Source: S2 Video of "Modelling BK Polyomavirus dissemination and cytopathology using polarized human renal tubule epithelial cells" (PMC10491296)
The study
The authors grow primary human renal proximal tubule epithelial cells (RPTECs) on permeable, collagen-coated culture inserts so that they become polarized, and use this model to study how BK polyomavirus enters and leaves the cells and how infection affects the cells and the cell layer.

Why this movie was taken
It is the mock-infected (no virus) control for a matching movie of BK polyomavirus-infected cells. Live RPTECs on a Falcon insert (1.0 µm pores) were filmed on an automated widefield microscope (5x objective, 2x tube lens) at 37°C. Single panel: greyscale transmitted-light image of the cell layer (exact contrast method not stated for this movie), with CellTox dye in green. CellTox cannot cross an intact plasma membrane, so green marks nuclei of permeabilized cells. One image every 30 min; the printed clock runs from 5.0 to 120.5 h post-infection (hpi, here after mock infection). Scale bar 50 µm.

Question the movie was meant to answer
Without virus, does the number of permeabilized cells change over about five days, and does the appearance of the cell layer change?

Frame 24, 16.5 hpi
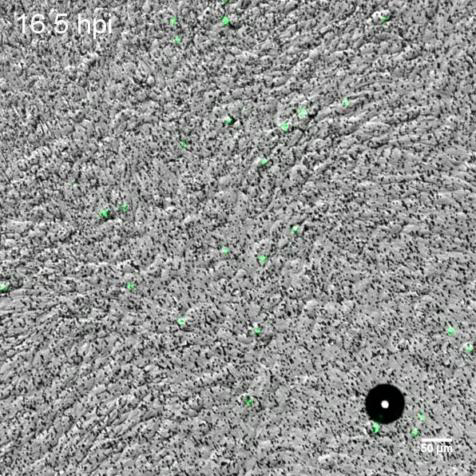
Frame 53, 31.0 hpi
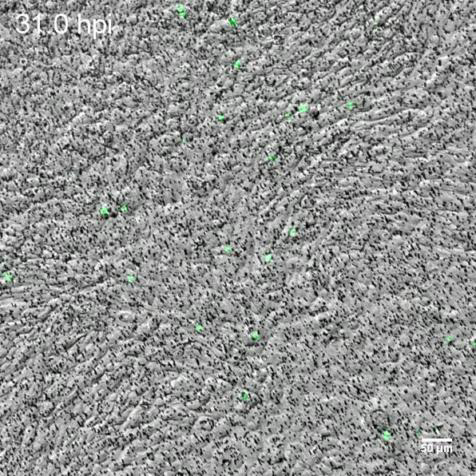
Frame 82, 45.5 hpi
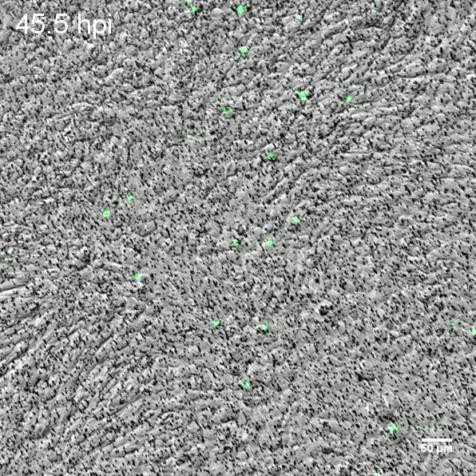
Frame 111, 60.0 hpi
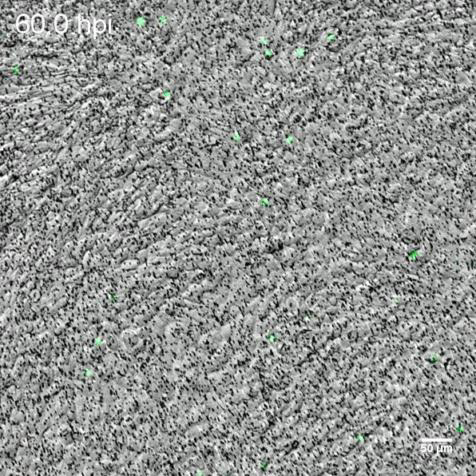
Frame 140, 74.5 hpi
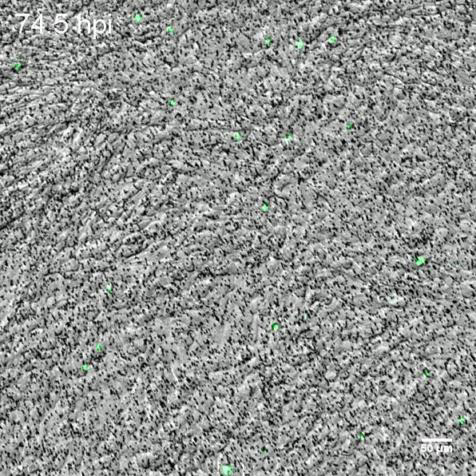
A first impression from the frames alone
A dark rounded, unlabelled body probably marks the place of a death many hours before the membrane fails. Frames: a compact dark rounded body without CellTox stands right of centre at about 38-47.5 hpi and is still traceable at 51.0 hpi. When its position is carried through the insert shift using nearby corpses as landmarks, it falls within roughly a cell width of the nucleus that becomes labelled at about 60.5 hpi. The notes treat that nucleus as an isolated new death with no precursor. Inference: the cell may have rounded or bulged while its membrane stayed intact for 10-20 h before failing. The notes describe a similar but shorter sequence (dark body from 46.5, label at 50.5 hpi). Known: apoptotic or extruding epithelial cells can round up before secondary membrane rupture. The body is not clearly followed between 54.5 and 60 hpi, and my registration is by eye.

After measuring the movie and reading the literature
Dark spot precedes one mock-cell membrane failure
In an uninfected kidney-cell layer, one of six newly dye-labelled nuclei appeared where a dark rounded spot had been seen for many hours, but whether that spot was the same cell, already dying, could not be shown.

What could not be tested comes first. Nothing here shows that the dark body and the later labelled nucleus are one unbroken cell, or that the cell was dying early. There is no caspase signal, membrane outline or height, and the compact shape is lost ten hours before the label.

The sighting itself holds. Filter pores fix the geometry, and registration is unique at both jumps of the insert. The nucleus that takes up CellTox at 60.5 hpi maps back onto the body: about 2 um away at 45.5 hpi and 9 um at 50 hpi. Dye is absent through frame 111 and enters within one 30-minute step. Dark relief remains at the site throughout. Yet its strength dips between about 50.5 and 55.5 hpi: the run before label is 30-31 h at lenient thresholds but only 4-5 h at strict ones. Random sites match it in 0.4-1.3% of cases; with six labels and a chosen example, chance is not negligible.

I therefore favour one cell bulging while sealed (about 55%), against an unrelated body over a neighbour (about 30%) or a cell that rounded, recovered and rounded again (about 13%).

It is not a rule in mock. One of six new labels has a clear body, one is ambiguous and four have none. Of three clear bodies followed, two never label, one for over 40 h by eye.

The infected movie shows the ordinary version. Of 112 isolated new labels, 13 have a dark run of at least 5 h (local controls 1.8%) and 5 of at least 10 h (0.8%) at the 95th percentile; none reaches 20 h. Mean darkness exceeds controls in the last 6-10 h. The picture sheet shows cells swelling into domes that often collapse as the nucleus labels. Some results are weaker: most events have no such run, two of the longest are static texture, relief was slightly lower at event sites 18 and 24 h before, and one sustained score gave no excess at z>3. I withdraw the claim that the mock lead is longer than every infected one.

The paper already names ballooning and lysis in S1, without a lead time. S4 Fig includes a rounded cell without CellTox among labelled ones, and S5 shows two mock detached cells, both CellTox-positive. Swelling or apoptosis before permeabilization is established, as is live extrusion before death. What remains is one possible long-lead example in uninfected cells. A membrane dye, caspase reporter and z-stacks on many wells would decide it.

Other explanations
(1) A body unrelated to the later death (debris, sealed shed cell on top, dome), with a neighbour permeabilizing under or beside it: about 30%. For: 2 of 3 clear bodies never label; 5x widefield has no z; shape changed at 50 hpi; six labels and a chosen example raise a 0.4-1.3% chance match to roughly 3-8%. Against: place match.
(2) A live cell that rounded, recovered at 50.5-55 hpi, then rounded again and died, so the true lead is only about 5 h: about 13%. For: the two strong phases. Against: some dark relief persists between. Not separable here from the main reading.
(3) Dye or imaging artefact (nucleus already permeable but unseen): about 2%. Against: other corpses are labelled in the same frames; green is at background until 111.
(4) Registration error or splice: excluded. Global defocus at 50 hpi: unlikely, sharpness 27.3-28.2 and mean about 145 throughout.

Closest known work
Nearest: PMC10491296 (source; opened): ballooning then lysis in infected RPTECs with the same dye. Left as new: only a lead time (hours, a minority of infected events) and one possible long-lead mock example.
PMC10657445 (passages opened): swelling activates NINJ1 and precedes permeabilization; apoptotic cells lose membrane integrity later. Same principle; MEFs, added triggers.
PMC12571905 (passages opened): live MDCK cells shrink for minutes, extrude alive, then die. Same order of events, different time scale, no dye lag.
PMC8720079 (passages opened): blebbing phase before dye-positive secondary necrosis in anti-Fas L929 cells.
PMC8496789 (abstract only): rounded epidermal cells can be reintegrated.
Seven relevant-topic papers from five searches were not exhaustive.

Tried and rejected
General rule that a body precedes mock deaths: rejected, 1 of 6 (4 none: two reach at most 1.9 on the darkness scale, two only 2.7; (113,297) ambiguous at 3.7 on pore texture; the first, frame 31, had only 6 pre-label frames in the score but was viewed from frame 3).
My earlier claim that the mock lead exceeds all 112 infected deaths: withdrawn. At the 90th percentile one infected run is 26.5 h (mock 31 h), and at the 97.5th and 99th the mock run (5, 4 h) is shorter than the infected maximum (13, 8 h).
Infected controls: local relief was slightly lower at future event sites than controls at -24 h (p=0.016) and -18 h (p=0.017), so sites were not identical at the start; darkness did not differ from -24 to -12 h. At label itself darkness did not differ (p=0.2) and relief was lower. Two of the three 10-h-plus runs in a check (ev27, ev87) look like a static dark spot and a fold; only ev26 is a clear swelling body.
A sustained -10 to -3 h score found no excess (z>3: 0/112 against 6/2240; z>2.5: 6/112 against 29/2240, a modest excess).
Second example (body 46.5, label 50.5 hpi): no interior new label found; unresolved. Labels at frames 96 and 99 not counted: faint drifted edge signal and scale-bar overlap. Scoring automatic, not human-blind.

